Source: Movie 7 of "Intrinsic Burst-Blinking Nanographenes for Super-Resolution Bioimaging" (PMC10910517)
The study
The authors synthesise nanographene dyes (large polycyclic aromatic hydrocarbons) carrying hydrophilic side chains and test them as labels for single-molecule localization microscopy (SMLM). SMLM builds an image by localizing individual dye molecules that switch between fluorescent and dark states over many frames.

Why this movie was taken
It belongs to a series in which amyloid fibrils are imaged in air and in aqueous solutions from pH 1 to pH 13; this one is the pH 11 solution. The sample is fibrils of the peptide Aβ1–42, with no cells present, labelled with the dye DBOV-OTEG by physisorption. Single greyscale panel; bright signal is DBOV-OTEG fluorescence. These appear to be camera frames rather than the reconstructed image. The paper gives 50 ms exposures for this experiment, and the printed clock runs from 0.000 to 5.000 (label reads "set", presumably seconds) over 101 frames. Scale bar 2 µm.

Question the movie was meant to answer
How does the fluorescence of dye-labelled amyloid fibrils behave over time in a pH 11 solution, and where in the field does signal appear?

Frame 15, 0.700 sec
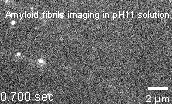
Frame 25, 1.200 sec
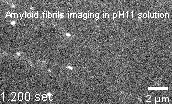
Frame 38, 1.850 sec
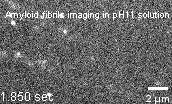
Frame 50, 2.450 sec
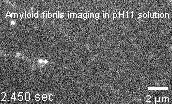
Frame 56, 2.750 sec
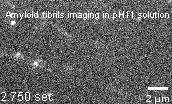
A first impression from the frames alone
A few discrete sites are re-used over seconds, with dark gaps up to nearly 3 s. Seen: compact emission in the patch returns to about four positions. The site lit at 0.65-0.95 s and the nearer member of the 2.15-2.45 s pair coincide by eye. The third site (2.75-3.0 s) is the same one lit at 3.95-4.05, 4.4 and 4.8 s. The site that dominates from 3.7 s coincides with a weak spot at 0.55 s and with the side lobe of the 0.85 s burst. The notes treated several of these as new or 'different' dyes. Inference: either single adsorbed molecules have second-scale recoverable dark states, or a few preferred pockets repeatedly capture dye. Random adsorption along a fibril would spread positions more evenly.

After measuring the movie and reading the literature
Same fibril spots light up again after darkness
Three spots on a dye-labelled amyloid fibril went dark for up to 1.35 seconds and lit again within about 55 nanometres of the same place, as expected if dye molecules stuck there blink, although the identity of the molecules was not tested.

Two things must be said first. No available test shows that the same molecule returns: polarization, photon counts and washout cannot be measured in these clipped 8-bit frames. And the dry-air movie, which would best rule out dye recapture from liquid, did not pass the chance test (2 of 14 bursts, p=0.16).

The sample is an amyloid fibril carrying a dye known to blink. The first reader saw light returning to a few places in one forked patch.

Return is real at 3 of 5 fitted emitters. Site A lights at frames 14-20 and 48-50, 36 nm apart, at nearly equal levels, after 27 frames at baseline (1.35 s). Site C has eight on-periods between frames 56 and 101, all fitted visits within 55 nm. Site D goes dark briefly and returns 25 nm away. Across the field 7 of 18 bursts recur against 0.76 expected, while 11 of 18 do not. Drift stays within about 25 nm. Visit positions scatter slightly more than their formal errors, so closely spaced dyes remain possible.

Two details fail. The gap of nearly 3 s rests on a faint early spot at D: right place, less than half the later brightness, and similar faint light is present at frames 5-9. And there are not about four sites: a weak fifth emitter lies 160 nm from bright site B, which was brightly lit once.

The recurrence repeats beyond chance in 4 of 5 other movies, at pH 5, 7, 9 and 13. In air, 2 of 11 sites re-lit at the same fitted place, and one further candidate failed.

The likeliest cause is intrinsic blinking of fixed dyes. The dye was present while fibrils grew, and the samples were dried and washed three times. The paper reports intrinsic burst blinking, unaffected by pH, and plots one molecule lighting twice more than 100 s apart. In its air control most dye is dark after imaging. A related study found that stably bound thioflavin T also self-blinks on fibrils and recovers spontaneously. The mechanism here is inferred from these, not measured.

Gaps here are much shorter than the published averages imply, and on-times look longer, but 5 s clips and bright-site selection bias both. What remains new is only a site-by-site count in one clip, so I score it low.

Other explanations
1. Two or more dyes within about 50 nm firing in turn: about 10% as the main cause. For: mild excess scatter at A, C and D; dense labelling is plausible where diffuse light is seen. Against: two A visits have matching levels; C repeats eight on-periods in one small area.
2. Preferred pockets recapturing dye from solution: about 6%. For: position cannot exclude it; air is the weakest movie; the dye forms about 10 nm aggregates in PBS. Against: dye present during growth, three washes, no dye stated in the imaging solution; 2 of 11 dry air sites still re-lit.
3. Random adsorption along the fibril: under 1% for the recurring bursts (p≤0.002); it could still describe the 11 of 18 bursts seen once.
4. Drift, replayed frames or noise: about 1%.

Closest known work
Nearest: PMC10910517 (source, opened): same dye, same fibrils, recurrent blinking of single molecules; left over is only the site-by-site count for this clip. PMC11299178 (opened, passages): thioflavin T stably bound to alpha-synuclein fibrils self-blinks in air and PBS, with spontaneous recovery from long dark states; unwashed samples add transient binding. Same question, different dye and protein. PMC8283754 (opened, passages): parent DBOV said to blink intrinsically with fluorescence recovery in different environments; no fibrils in the passages read. PMC9684143 (opened, passages): emitters in SMLM often blink or bind many times and can be grouped; general method. Abstract only: PMC7536177 (blinking cycles over seconds, overcounting, other fluorophores), PMC12723734 (transient binding on curli).

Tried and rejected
First chance test (19 of 30) was inflated by a nearly always-on dye flickering across threshold near the caption; replaced by dark-verified tests. Single-emitter fit of A gave 44 nm at 3.6 sigma; joint fitting gave 36 nm. My first draft said C visits lay within 35 nm; the full spread is 55 nm. Common-position chi-square went mildly against identity at C, A and D. Air failed the chance test at both thresholds (p=0.16 and 0.25), and 1 of 3 air candidates failed the position check; at pH 7, 2 of 16 failed. Early D agrees in place, not brightness. The pH 5 field is crowded, so chance alone gives 20.9 of 111 there. A background printout in a check was NaN (bad crop) and unused. Unverified automatic gaps in a check are not used as gap lengths.

